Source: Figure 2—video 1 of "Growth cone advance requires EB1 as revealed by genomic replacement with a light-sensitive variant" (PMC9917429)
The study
The authors edit the genome of human induced pluripotent stem cells so that endogenous EB1, a protein that binds growing microtubule plus ends, is replaced by a version (π-EB1) with a blue light-controlled dimerization module (LOV2/Zdk1) between its N-terminal microtubule-binding half and its C-terminal half. They turn the cells into cortical neurons (i3Neurons) and test what EB1 does in developing neurites.

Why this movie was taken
It tests the tool in living, differentiating neurons. The cells carry π-EB1 and also lack the related protein EB3 (π-EB1 EB3-/-). The single grey channel is EGFP on the C-terminal half of π-EB1 (EGFP-Zdk1-EB1C). One panel. Blue-light sequences of 3 s are separated by 5 min of darkness, so the clock jumps between sequences. The printed clock (minutes:seconds) runs from 00.0 to 15:11.4. Scale bar 10 µm.

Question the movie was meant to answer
How is the EGFP-tagged C-terminal half distributed in the neurons during each blue-light sequence, and how do successive sequences compare?

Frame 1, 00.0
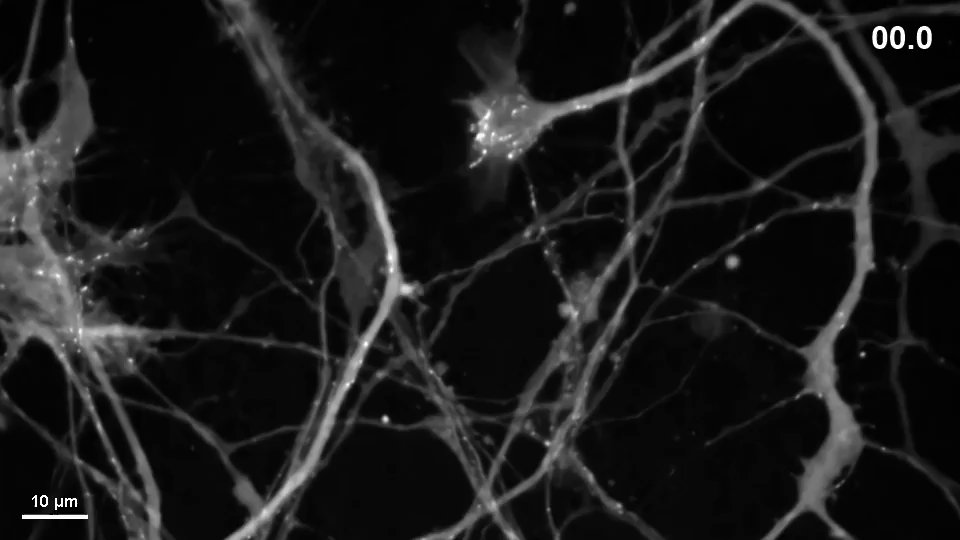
The neurons carry an EB1 that blue light can split, and this frame catches it still largely assembled. EB1 normally tracks growing microtubules: its N-terminal half recognises the GTP-like tubulin cap at the plus end, and its C-terminal half recruits partner proteins there, including SxIP-motif proteins. In π-EB1, Zdk1 on the C-terminal half grips LOV2 in the dark. Blue light changes LOV2 and releases that grip, so the EGFP-tagged C-terminal half should leave the plus ends, while the unlabelled N-terminal half, invisible here, probably stays. The light that excites EGFP also triggers the switch, so only the earliest frame approximates the dark state. Without EB3, a related protein has less chance to compensate.

The C-terminal half is now concentrated on many plus ends. Short, comet-like streaks crowd the growth cone at the tip of the thick neurite, where many microtubules are probably growing, but are largely absent from its faint, thin veils. More streaks and puncta mark the cell bodies and thin processes, although some puncta may not be comets. The haze filling somata and shafts is probably unbound protein, brighter where the cell is thicker. The test is whether the comets vanish within seconds of light and return after 5 min of darkness.

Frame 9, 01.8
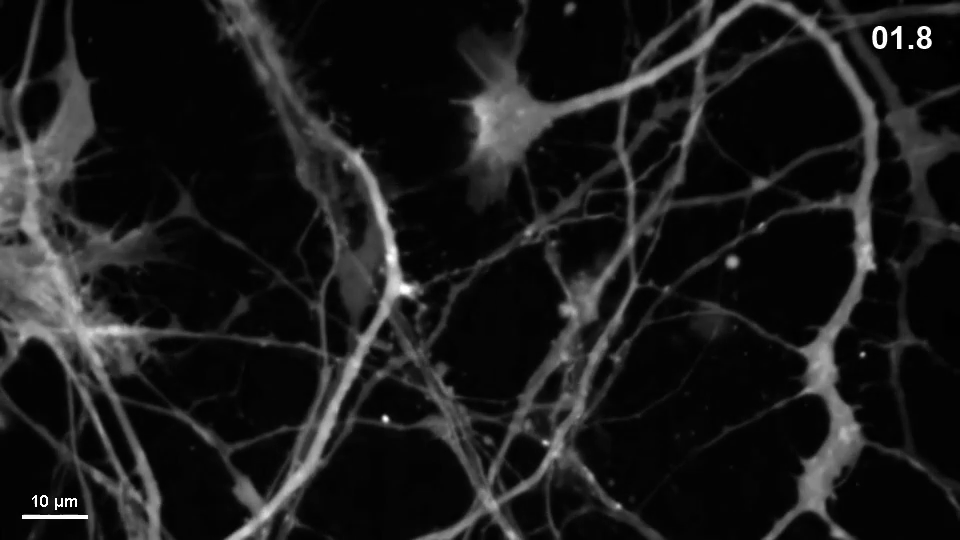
The neurons have shed the C-terminal half of EB1 from their plus ends within about half a second of light. The comets in the growth cone, cell bodies and thin processes are nearly all gone by 0.6 s and do not return by 1.8 s. LOV2 probably let go of Zdk1 almost everywhere at once, and the freed C-terminal half, with no microtubule-binding domain of its own, diffused away. The thin veils support this: they brighten by up to a third, as expected if the protein joined a soluble pool. Thick shafts, and even a round body without comets, also brighten by about a tenth, so part of that gain is probably imaging. A bright crescent stays along the growth cone's front edge after the comets leave it, probably a thick fold or ruffle full of soluble protein.

Bleaching fits poorly, because the cytoplasm does not dim as the comets vanish. Loss of growing ends in every process this fast is also unlikely, although microtubules themselves are unlabelled. A few bright spots along neurites persist, so these are probably not comets but swellings or aggregates. The growth cone keeps its overall shape, so the split precedes any obvious change in form.

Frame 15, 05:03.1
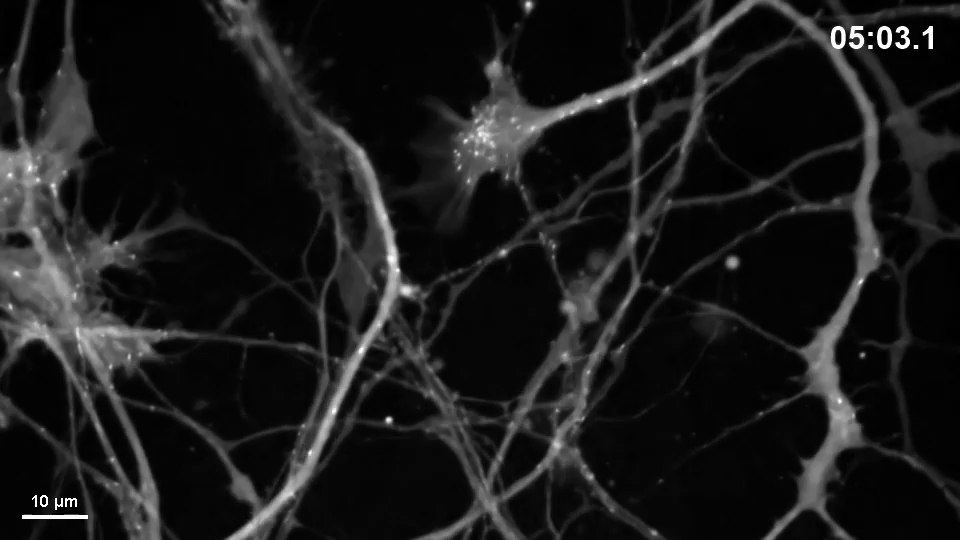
During the dark interval the neurons have put EB1 back together, and its C-terminal half is again on growing plus ends. No comets had come back by 2.4 s, but the first view after darkness shows dense, short comets in the central growth cone, with others in its shaft, the somata and thin processes, about as many as at 00.0. LOV2 probably relaxed to its dark form and recaptured Zdk1. In isolation, wild-type oat LOV2 relaxes with a time constant near one minute (PMC3867380), so 5 min is ample, though the return itself went unrecorded. New synthesis could hardly refill every process so quickly, and the recovery argues further against bleaching. The comets probably sit on freshly added tubulin, since a cap turns over within seconds, but whether these are the same microtubules cannot be told.

The growth cone has also remodelled: one lobe has narrowed to a knobbed stalk and faint veils now fan from its front, still largely comet-free. One ray of the fan nearly reaches the already curved neighbouring thick neurite, where a faint strand had spanned most of the gap at 00.0. Filopodia had therefore probably found this neighbour before the first split. Growth cones remodel routinely, so 3 s of light need not be the cause.

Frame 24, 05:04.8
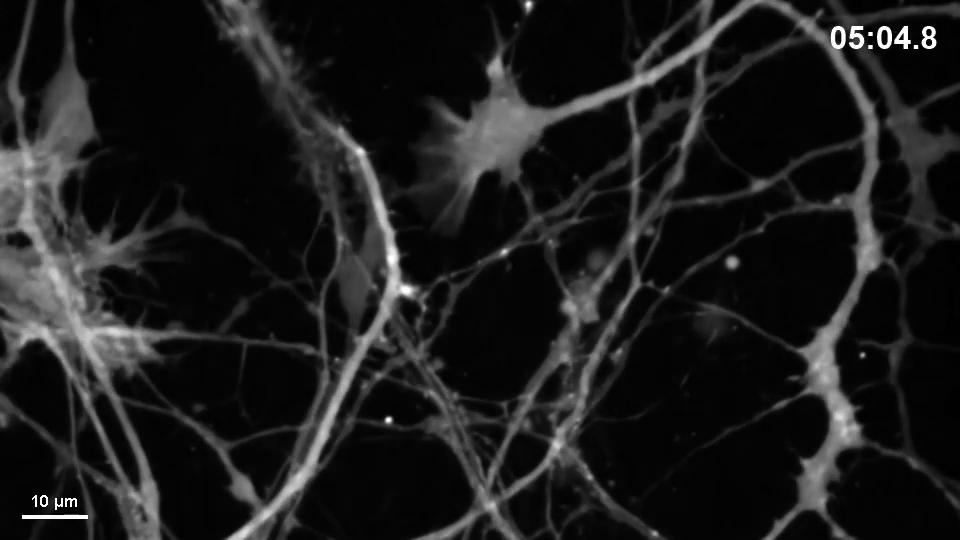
The neurons split EB1 a second time, as fast as the first. The C-terminal half leaves the plus ends in the growth cone, its shaft, the clustered cell bodies and their small side processes by 0.6 s into this sequence, and the comets stay away through 05:04.8. The recovered complex was therefore not only rebuilt but again light-sensitive: LOV2 had probably returned to its dark form and could release Zdk1 once more. Because these comets vanish on cue, they were very likely EB1 complexes on growing ends. The bright spots beside the bend of the thick neurite again persist, supporting their reading as something else.

The freed protein again spreads through the cytoplasm, and the growth cone's fan of veils is clearer than when the comets were present, although slight veil movement could contribute. SxIP partners have probably lost their dock on the plus ends, but they are unlabelled, and the growth cone has not collapsed or retracted within 2 s.

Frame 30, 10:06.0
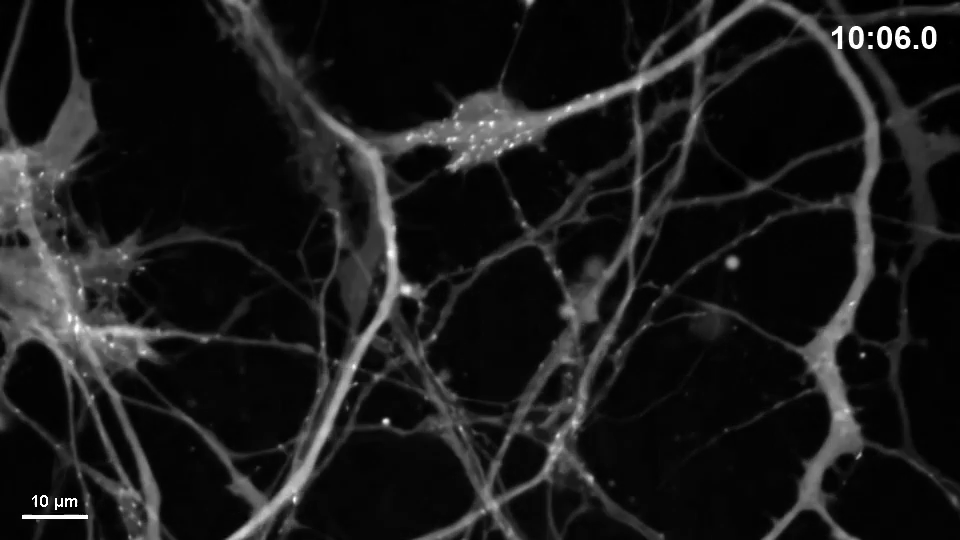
The neurons have rebuilt EB1 a second time in the dark. Its C-terminal half was still off the plus ends at 05:05.4, but now dense comets fill the growth cone and reappear in its shaft, the clustered cell bodies and thin processes. A return this widespread after two light sequences suggests that LOV2 and Zdk1 recombine without obvious loss of function, although the speed of recovery again went unrecorded.

Meanwhile the growth cone has reorganised. Its broad fan of veils is gone, and a tapered extension now reaches the neighbouring thick neurite, with a thinner side strand and small web joining it nearby. Comets lie in the base of this extension, so microtubules are probably growing into it behind the actin-rich front, as growth cones do elsewhere when they consolidate an advance, though one view cannot show their direction. The neighbour was already curved here before the extension arrived, so contact did not make the bend. Its stretch near the contact has shifted about 1 µm toward the growth cone since 05:03.1, while more distant parts stayed put, as adhesion and pulling could produce. Two 3 s splits evidently did not prevent this advance; nothing here shows that they caused the remodelling.

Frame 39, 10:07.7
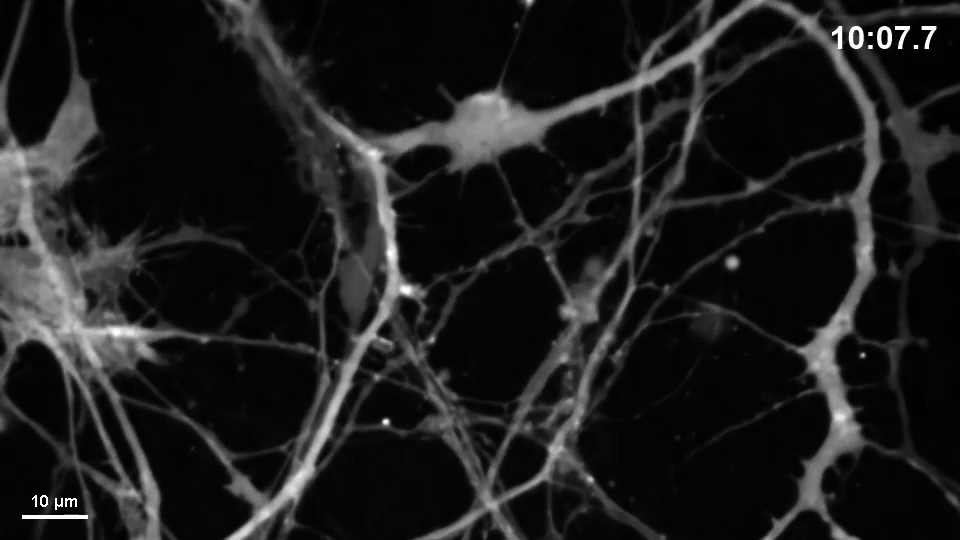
The neurons release EB1's C-terminal half from their plus ends a third time, with no sign that the switch is tiring. Comets that filled the growth cone, the base of its extension, its shaft and the clustered cell bodies are nearly all gone by 10:06.6, and none has returned by 10:07.7. The loss is nearly complete by the first view after light, so the true release time could be well under 0.6 s; LOV2-Zdk pairs elsewhere part within a fraction of a second (PMC8313864). LOV2 has evidently stayed responsive through two recoveries.

The freed protein now fills the body of the growth cone almost evenly and brightens its extension up to the bent neighbouring neurite. A bright cap appears on the growth cone's rounded flank and strengthens through 10:07.7, probably soluble protein filling a thick fold or ruffle. The brighter spot at the meeting point probably reflects soluble protein in overlapping processes, though a slight focus change could also contribute. The extension keeps its reach and the neighbour stays bent, so the contact does not depend on EB1's C-terminal half from second to second. Adhesion and existing actin and microtubules probably hold it, but none is labelled.

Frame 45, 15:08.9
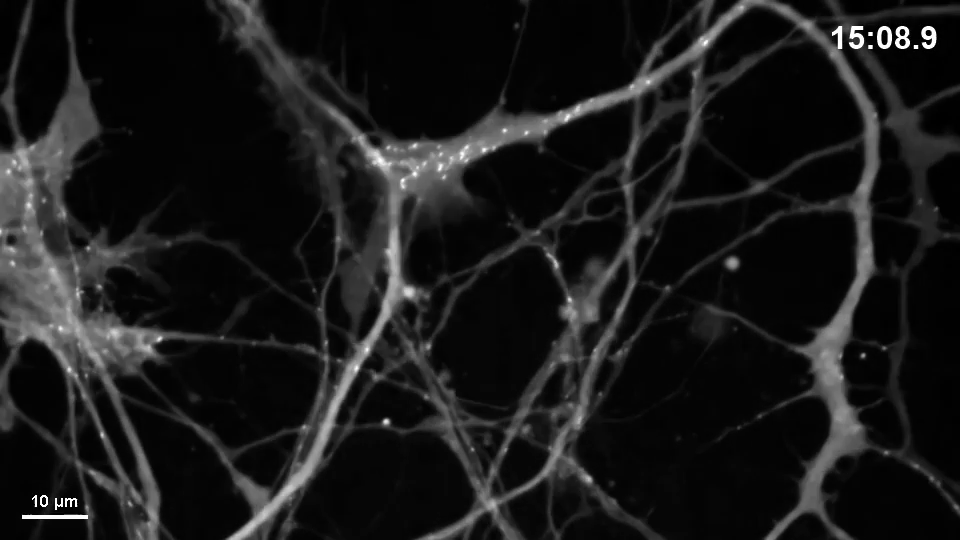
The neurons have put EB1 back together a third time. Its C-terminal half was still off the plus ends at 10:08.3, but after the dark interval comets again mark the growth cone, its shaft, the clustered cell bodies and several thin processes. Three returns show that the split is repeatedly reversible, with most of the EGFP-tagged pool still able to rebind.

The growth cone has meanwhile moved its bulk forward: the rounded body behind the narrow extension has flattened into a broad wedge against the neighbouring neurite. Comets now crowd almost to the contact, so growing microtubules probably followed the cytoplasm into the extension, supporting the earlier reading of a consolidating advance. A faint, comet-free veil spreads along one side, probably actin-rich. The neighbour is straighter on either side of a sharper corner shifted toward the growth cone, which favours adhesion and pulling over mere overlap. Brief splits have not prevented this progress, but most of the interval was dark, with EB1 probably intact.

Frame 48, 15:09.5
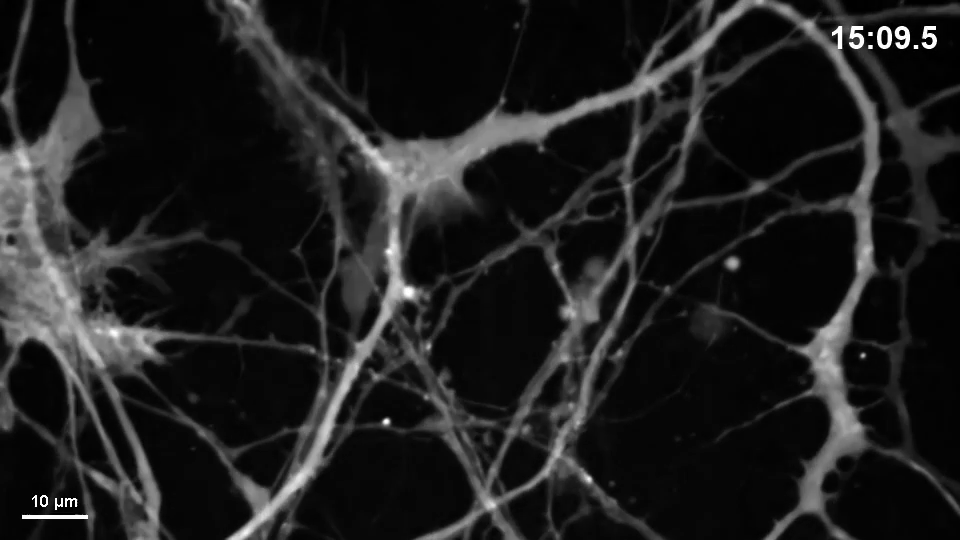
The neurons split EB1 a fourth time, again within the first 0.6 s of light. The C-terminal half leaves the plus ends in the growth cone's broad wedge, its shaft, the clustered cell bodies and their side processes almost together. A release this uniform, in thick somata and thin neurites alike, suits a switch built into each molecule better than a signal spreading through the cell. After three dark recoveries, LOV2 still lets go of Zdk1 with no visible slowing: only a faint trace, about a quarter of the starting contrast, remains where comets had been, as it did 0.6 s into the earlier sequences.

The cell-body cluster and wedge look smoother, and the veil brightens by more than a third, as expected if the freed protein joined the soluble pool. The cytoplasm brightens too, but so does a round body without comets, so part of that gain is probably imaging. Faint mottling in the wedge includes dark patches and is much weaker than the comets were, so it may be vesicles or folds. A few spots stay bright near the contact, beside the neighbour's bend and at the base of the cluster, so they are probably not comets. The growth cone keeps its veil and its contact, so losing EB1's C-terminal half has not visibly altered its form within this half second.

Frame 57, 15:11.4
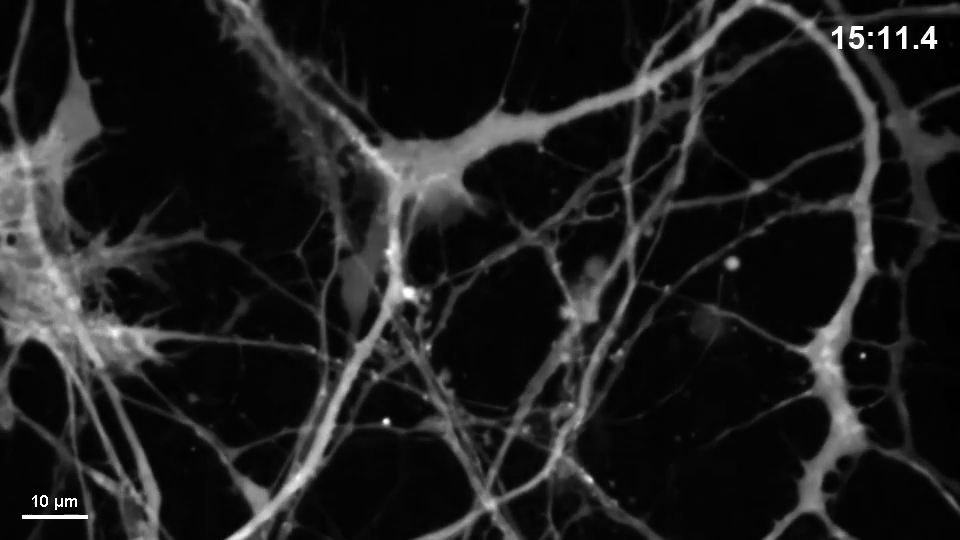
The neurons keep EB1 split to the end of the fourth light sequence: no comets return in the growth cone, shaft, somata or thin processes. This does not by itself show that continued light is holding LOV2 open, because isolated wild-type LOV2 takes about a minute to relax even in the dark (PMC3867380), so 2 s would be too short for recapture either way. The last faint traces at former comet sites fade between 15:09.5 and 15:10.2, and the wedge changes little afterwards. A few late releases, or freed protein still evening out, could explain that small second step.

A thin ridge sharpens where the wedge meets its veil. Unlike a comet, it stays in place, so it is probably a membrane fold or a ruffle thick with soluble protein. The contact and the neighbour's corner hold.

Across four sequences, the C-terminal half leaves plus ends within about a second and returns after each dark interval, with similar numbers of comets each time. Whether the N-terminal half stays on the ends is not visible here; in a companion movie of stem cells from this study, labelled N-terminal halves still form comets under blue light.

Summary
In the dark, LOV2 and Zdk1 hold the two halves of EB1 together, so its EGFP-tagged C-terminal half rides on growing microtubule plus ends. Blue light, which also excites EGFP, breaks the link. At 00.0 comets crowd the growth cone of a thick neurite and mark somata and thin processes. By 0.6 s nearly all are gone, and the C-terminal half has joined the cytoplasmic haze, most clearly in the thin veils. After each dark interval comets are back (05:03.1, 10:06.0, 15:08.9), and each light sequence removes them again. LOV2 probably relaxes and recaptures Zdk1 in the dark, but no frame records the rebinding.

Between sequences the growth cone narrows one lobe and fans out veils (05:03.1), reaches an already curved neighbouring neurite (10:06.0) and broadens against it (15:08.9). Growing microtubules probably follow this advance. Brief splits do not prevent it, and its cause is not shown.

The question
The C-terminal half starts each sequence on plus ends in the growth cone, its shaft, the cell bodies and thin processes, then becomes diffuse within about a second and stays so while the light lasts. The four sequences behave alike: about 113 to 124 detectable comets vanish each time, and their contrast falls to about a quarter by 0.6 s and lower by 1.2 s. Neither comets nor release are clearly lost.

The movie answers this clearly by eye: compare 00.0 with 01.8, 05:03.1 with 05:04.8, 10:06.0 with 10:07.7, and 15:08.9 with 15:11.4. It answers only partly for exact release speed, because the first view after light is already nearly complete, and for recovery time. General brightening after light is weak evidence of release, because a round body without comets brightens too. The movie does not show the N-terminal half, microtubule growth or an unswitchable control; a companion movie of stem cells shows N-terminal comets persisting in light.

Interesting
1. The growth cone meets a neighbouring neurite, whose existing curve sharpens into a corner. The neurite near the contact shifts about 1 µm toward the growth cone by 10:06.0 and nearly 2 µm more by 15:08.9, while distant stretches stay put. This could mean adhesion and pulling. I am fairly sure of the contact and shift, less sure of force. Continuous imaging outside the blue range, with labelled actin and membrane, then cutting the growth cone's shaft with a laser to look for recoil, would test it.

2. Comets fill the growth cone's centre and later crowd the base of its extension, but are largely absent from the veils. Microtubules may enter only where the growth cone commits to advance. I am fairly sure of the pattern, not of the order. A far-red microtubule label with an actin marker would show which arrives first.

3. A faint strand spans most of the gap to the neighbour at 00.0, and a ray of the fan nearly reaches it at 05:03.1, before the growth cone's extension arrives. Filopodia may have found and anchored to the neighbour first, then guided the advance. I am fairly sure of the strand, unsure which cell made it or whether it guided anything. Labelling the two neurons differently and cutting the strand before the extension forms would test it.

